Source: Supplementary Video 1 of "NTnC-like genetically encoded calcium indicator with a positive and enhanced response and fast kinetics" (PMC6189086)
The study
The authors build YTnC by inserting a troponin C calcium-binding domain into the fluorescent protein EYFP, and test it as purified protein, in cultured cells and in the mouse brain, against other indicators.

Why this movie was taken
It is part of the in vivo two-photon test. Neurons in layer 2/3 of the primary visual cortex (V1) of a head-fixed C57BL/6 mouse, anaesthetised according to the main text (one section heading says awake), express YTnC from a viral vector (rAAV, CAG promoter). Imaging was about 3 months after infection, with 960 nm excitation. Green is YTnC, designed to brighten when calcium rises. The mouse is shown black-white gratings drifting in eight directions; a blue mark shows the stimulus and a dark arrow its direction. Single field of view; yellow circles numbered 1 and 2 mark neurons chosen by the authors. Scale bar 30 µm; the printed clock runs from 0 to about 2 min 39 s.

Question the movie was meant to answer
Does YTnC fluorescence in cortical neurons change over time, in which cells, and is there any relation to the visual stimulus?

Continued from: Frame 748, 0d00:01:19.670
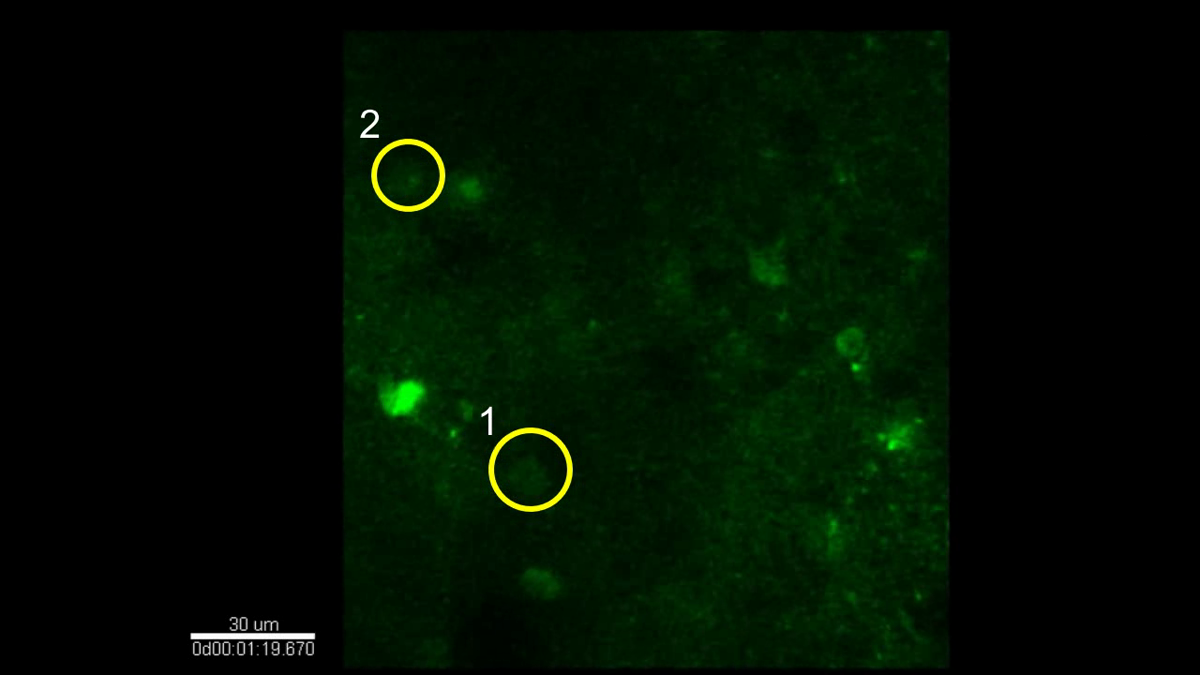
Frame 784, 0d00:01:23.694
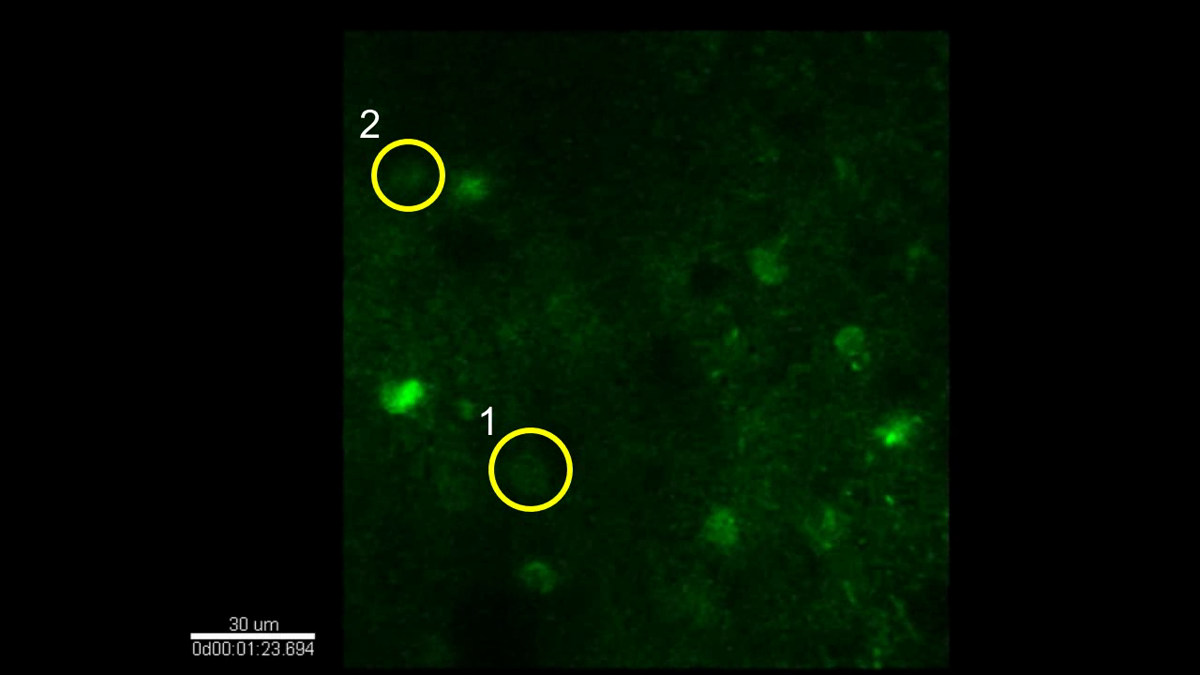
The unmarked neuron to the right of and below neuron 1 probably fires another burst with no grating marked. Its soma is only a faint patch from 81.3 to 82.1 s, becomes a distinct cell body by 82.9 s, and is slightly dimmer at 83.7 s, as expected if spikes admit calcium quickly and clearance has just begun. The ringed cell, the bright cell at the right edge and the soma nearest the burst do not rise with it, favouring calcium entry in this one cell. Small displacements, and a ring replacing the smoother soma below neuron 1, still indicate some depth change.

This is the same cell that lit up around 22, 48 and 68 s. Every one of its transients has come in a blank interval, and it stayed at the neuropil level through most of each grating. The delay after offset varies from about 1 to 9 s, so a fixed offset response explains it poorly. Spontaneous firing that gratings suppress fits better, whichever way they drift. Neurons 1 and 2 remain near neuropil level.

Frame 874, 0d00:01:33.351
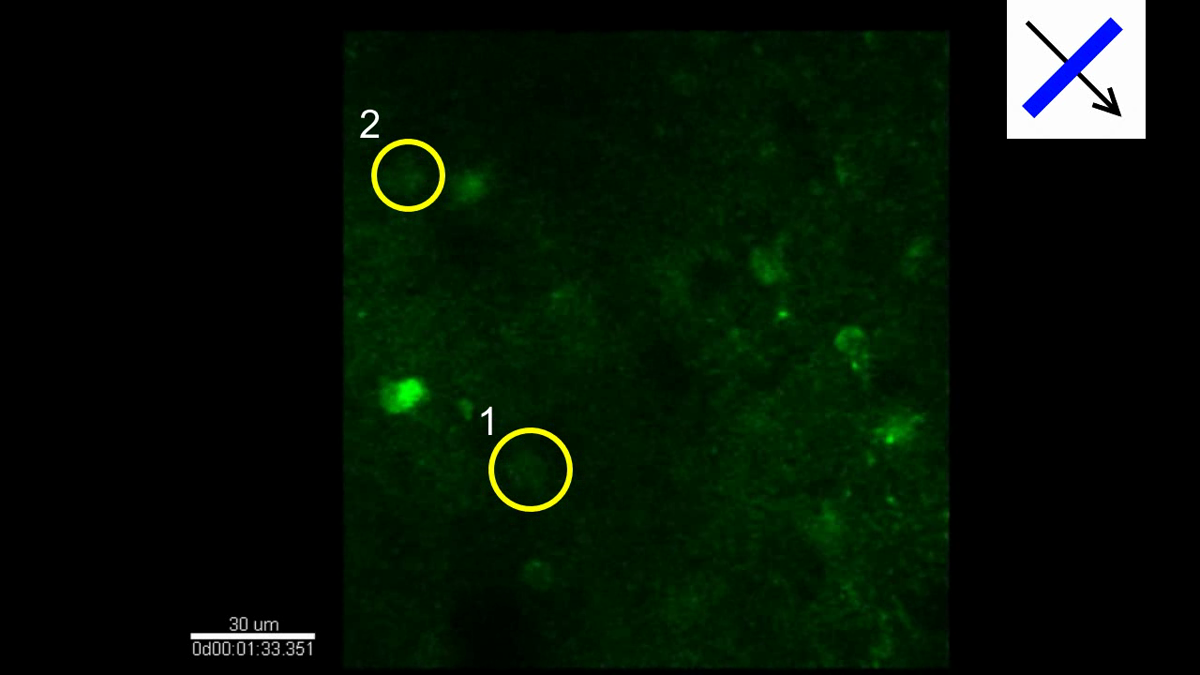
The neuron to the right of and below neuron 1 ends its burst and probably clears calcium quickly. Its distinct soma is almost gone by 85.3 s, before any new grating is marked, and stays lost through 93.4 s. The bright right-edge neuron also dims by 86.9 s and recovers only partly.

Depth change overlaps this decay: the ringed cell, the soma below neuron 1, the neighbour of neuron 2 and even the brightest soma fade by 86.9 s, then recover to differing degrees by 90.1 s. Because the bursting cell does not return with them, calcium leaving YTnC remains the better explanation for its loss.

The ringed cell sharpens around the onset of the new grating, drifting down and to the right, but its outline was already returning at 88.5 s, before the mark, and other cells recover too. Tissue movement therefore explains this better than a visual response. Neurons 1 and 2 show no clear transient during at least 3.2 s of this direction.

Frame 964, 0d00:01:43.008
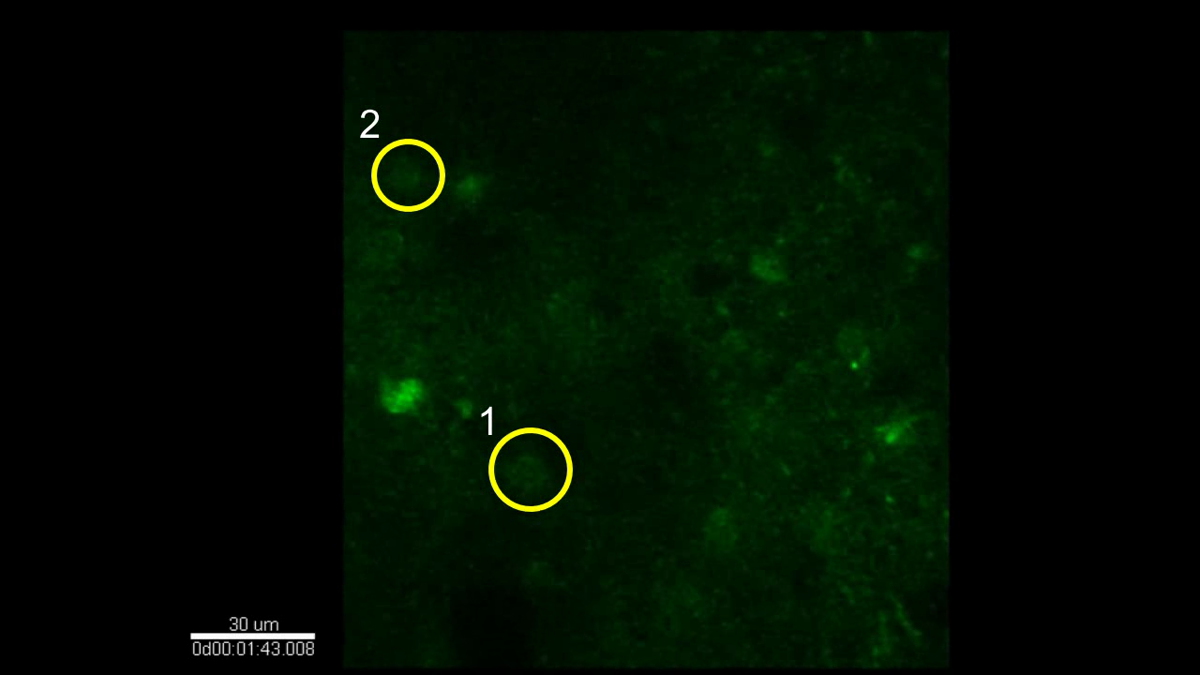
The unmarked neuron to the right of and below neuron 1 probably fires another burst as soon as the down-and-right grating ends. Its soma is lost in the neuropil at 99.8 s, when the mark has just gone, stands out at 100.6 s, about a second after offset, and fluctuates while dimming to 103.0 s, consistent with calcium binding YTnC and then being cleared. The soma below neuron 1 and the bright right-edge cell brighten a little at 100.6 s, so depth change may add to the rise. This cell has now been active in every interval without a grating and silent through most of every grating. A prompt rise at offset fits release from suppression; the longer delays seen before still point to spontaneous firing within the release.

The ringed cell is clear at 95.0 s, changes outline by 96.6 s and fades across grating offset until mainly its adjoining punctum remains. Calcium may be falling there, but the changing outline points to tissue movement too.

Neurons 1 and 2 show no clear transient during the more than 10 s of this direction. The faint outline of neuron 1 at 103.0 s is too weak to call a response.

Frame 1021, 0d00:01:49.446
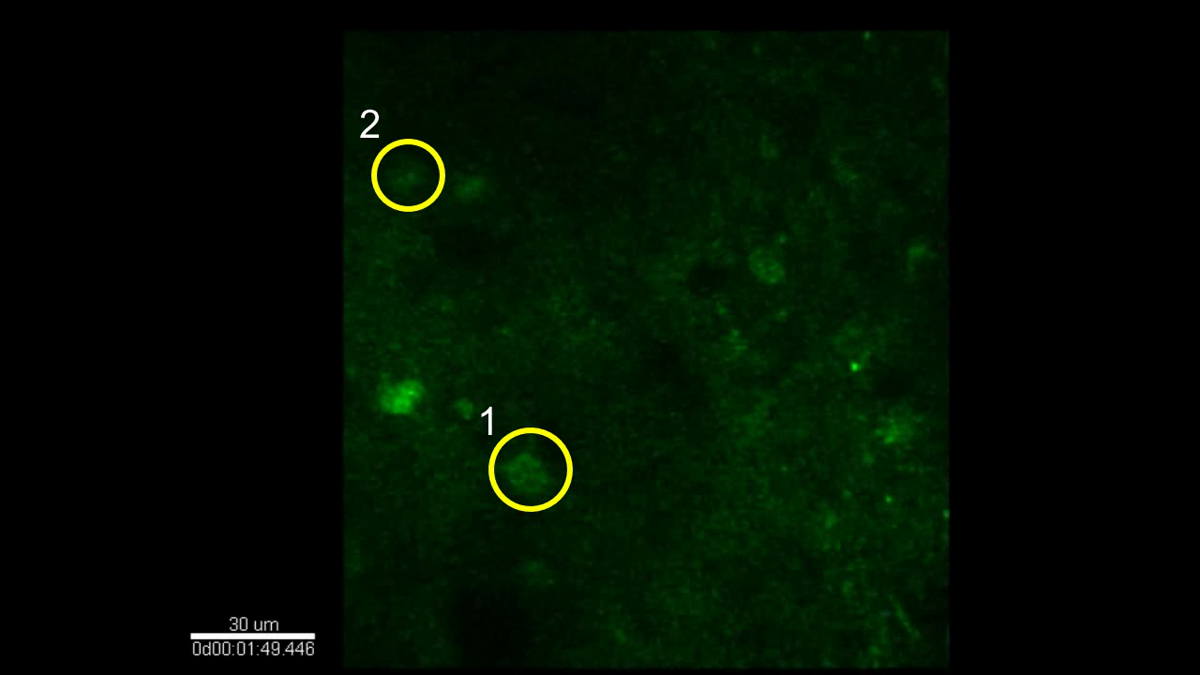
Neuron 1 probably shows its first clear calcium transient, just as the next grating begins. Its soma stays at most a faint outline through 108.6 s, then at 109.4 s its cytoplasm stands out around a darker centre, probably the nucleus, as expected if spikes admit calcium that binds YTnC. The stimulus mark comes on over this same 0.8 s image, so the movie cannot place the rise before or after motion onset; a response to onset is plausible, and a chance spontaneous burst remains possible. The neuropil brightens by about a tenth in the same image, but neuron 1 more than doubles its signal above it, and the small cell beside the brightest soma does not rise, so a general gain in signal is unlikely. Neuron 2 shows no transient.

The neuron to the right of and below neuron 1 dims, rises again at 104.6 s and is nearly lost by 106.2 s. Another short burst in the blank interval could do this, but the soma below neuron 1 follows a similar, weaker course, so tissue movement or shared activity may contribute.

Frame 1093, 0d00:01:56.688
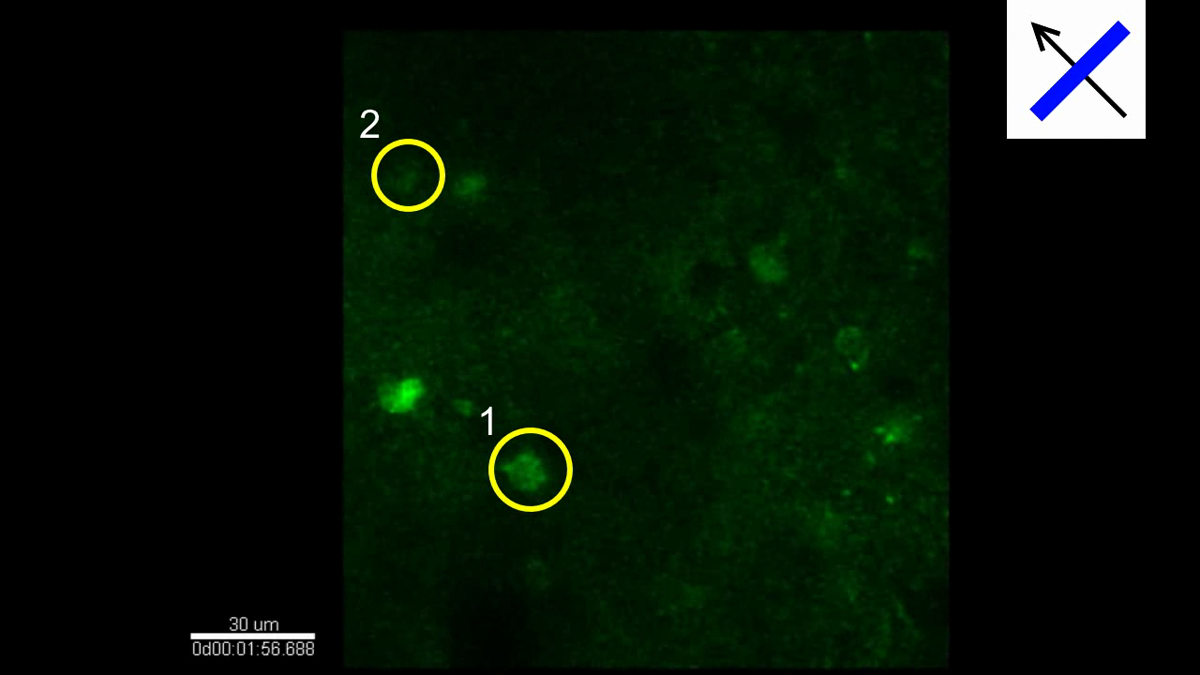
Neuron 1 probably fires repeated bursts throughout the grating drifting up and to the left. Its signal above neuropil climbs to about five times its resting level by 110.2 s, within about a second of the mark appearing, and stays high through 116.7 s with large swings: it peaks at 110.2, 111.9, 114.3 and, lower, 116.7 s, and nearly halves between peaks. Renewed spikes would refill the calcium that pumps remove between bursts and keep YTnC's troponin C domain partly occupied. The small cell and the other somata do not share these swings, and the tissue hardly moves sideways, so they probably reflect firing. The onset coincides with the mark to within one image, which makes visual drive the likeliest cause. The opposite direction evoked no clear transient, so any tuning would be to direction rather than orientation alone, though one trial cannot prove it.

The neuropil brightens as the grating appears and then settles over several seconds. The right-edge neuron rises modestly at 110.2 s and dims by 111.9 s, and the ringed cell regains its outline; shared drive or a depth shift could explain both. Neuron 2 remains near baseline.

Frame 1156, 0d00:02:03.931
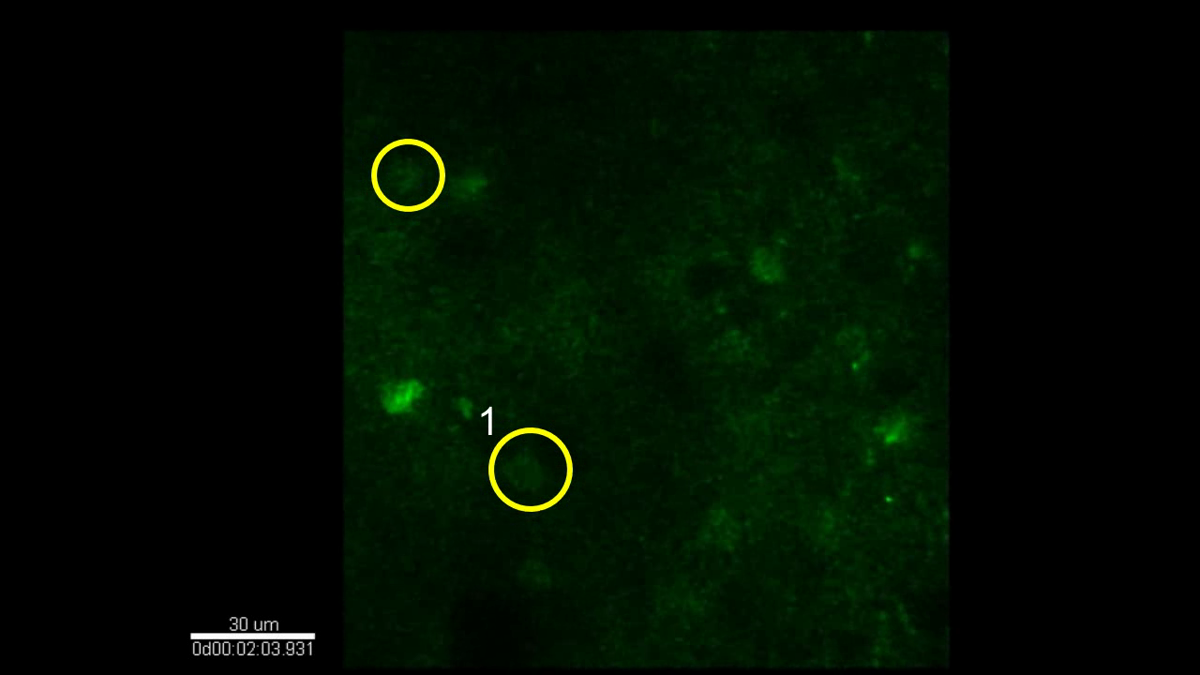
Neuron 1 probably stops firing around the end of the up-and-left grating and clears its calcium. Its soma dims from 116.7 s, still holds about half of its peak signal at 119.1 s with the mark present, drops further at 119.9 s as the mark disappears and is back near baseline by 122.3 s. Its signal began in the image in which the mark appeared and collapses as the mark goes, so it spans this grating almost exactly. That is the strongest sign of visual drive so far, though from one presentation; the decline before offset suggests adapting firing. The brightest soma and neuron 2's neighbour persist, so a general signal loss is unlikely.

The unmarked neuron to the right of and below neuron 1 behaves in the opposite way: it lights up at 120.7 s, about a second after offset, then dims over about 3 s as calcium is probably pumped out. It has been silent through most of every grating, so release from suppression, or an offset response, is plausible. The soma below neuron 1 and some neuropil brighten with it, and the ringed cell's outline partly returns, so a depth shift may exaggerate the change. Neuron 2 stays near baseline.

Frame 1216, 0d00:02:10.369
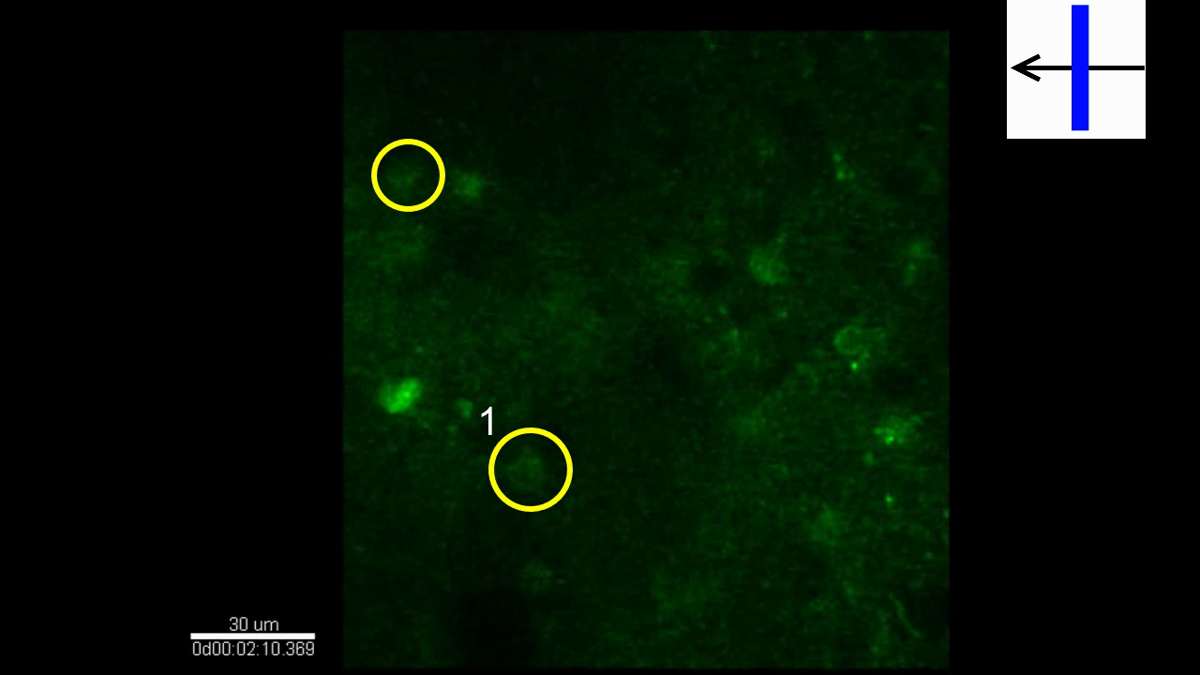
The neuron below neuron 2, near the left edge, probably fires a brief spontaneous burst. Its soma is indistinct at 128.0 s, stands out at 128.8 s before any grating is marked, and is again a diffuse patch by 130.4 s, consistent with calcium entering during spikes and then leaving YTnC as it is cleared. Neuron 2 and its neighbour change little during the rise, favouring activity in one cell, though a brief depth shift remains possible. This appears to be the cell that also lit up around 22 s, likewise between gratings.

The neuron to the right of and below neuron 1 finishes its decay: it remains visible until 125.5 s, is nearly lost by 127.2 s and does not return.

The ringed cell is dim at 129.6 s and more than doubles its signal at 130.4 s, in the first image with the leftward grating marked; the second ring reappears beside it and the neuropil brightens by about a tenth. As under several earlier gratings, this shared rise could be visually driven input reaching many processes and cells at once, or movement at onset that brings more tissue into focus. Neurons 1 and 2 show no clear transient in this first marked image.

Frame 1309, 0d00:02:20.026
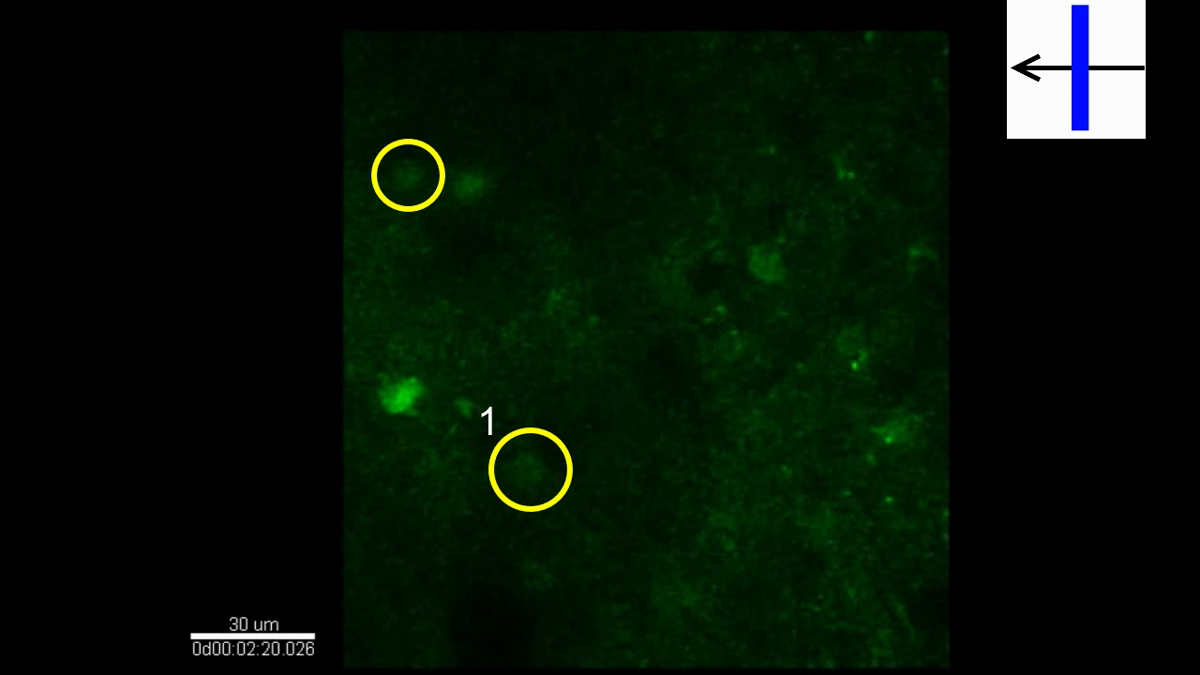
Neuron 2 probably responds to the leftward grating. Its soma is at its resting level at 130.4 s, in the first marked image, and doubles its signal above neuropil at 131.2 s, about a second after motion onset. It then declines slowly, losing roughly two thirds of the rise by 135.2 s, and a weak remainder lasts for most of the grating. Its neighbour does not brighten comparably, favouring calcium entry in this cell. A prompt start followed by slow decline suggests firing that adapts, or inhibition that follows the first drive; slow calcium clearance would lengthen the tail. Neuron 2's only earlier clear transient came during the opposite, rightward grating, so preference for this orientation is possible. But that one came about 7 s after onset and was taller and briefer, and each direction was seen once.

The ringed cell loses brightness over about 3 s, partly recovers at 136.8 s, then weakens again, so its brightening at grating onset was not a sustained visual response. Puncta and nearby somata also come and go, consistent with tissue movement. Neuron 1 shows no clear transient.

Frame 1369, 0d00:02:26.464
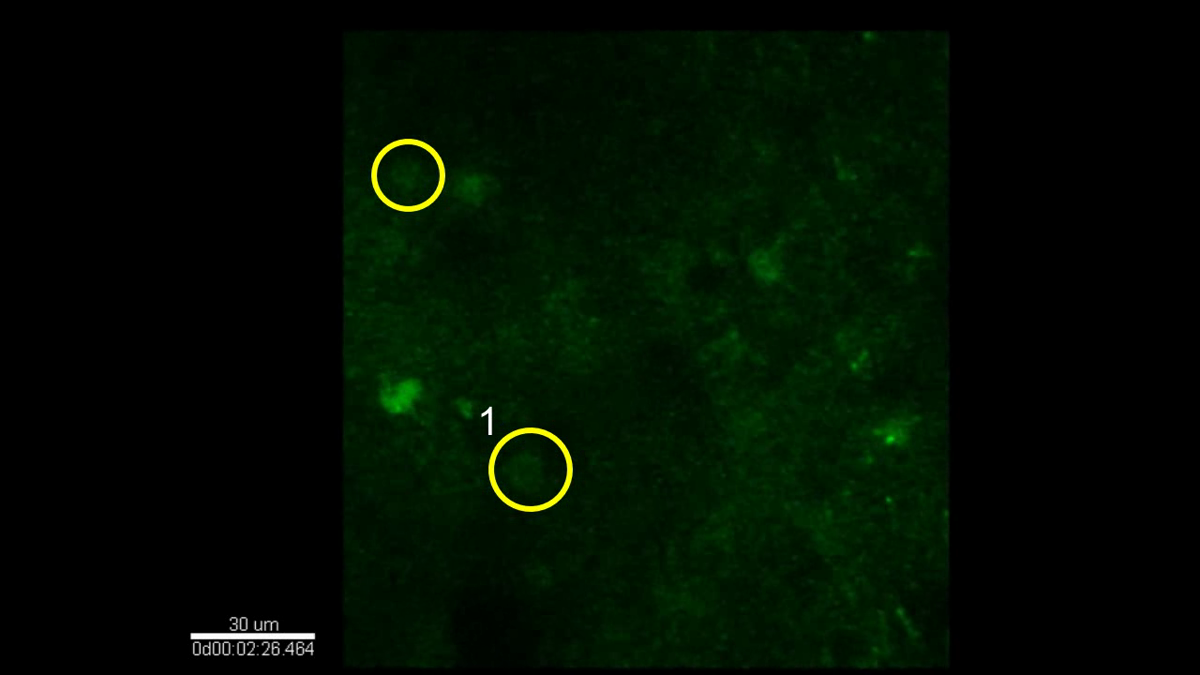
At the end of the leftward grating, the neuron to the right of and below neuron 1 probably fires another, weaker burst. Its soma becomes distinct at 140.8 s, in the first image without the mark, and has nearly merged with the neuropil by 142.4 s. The rise is about half its usual height or less, but it again comes only when the grating stops, fitting release from suppression or an offset response followed by quick calcium clearance.

This single event is less certain than its timing suggests, because the bright right-edge cell and a soma further to its right also brighten a little at 140.8 s, the ringed cell's outline fills in, and the lower-right neurites vanish and then return. A brief depth shift could explain all of these together, although a shared offset volley in several cells remains possible. The ringed cell then loses its outline while its adjoining punctum persists.

Neuron 2 keeps a weak remainder of its signal to about 142 s and is back to its resting level by 144 s; neuron 1 shows only a faint trace. Neither gives an offset response that YTnC resolves here.

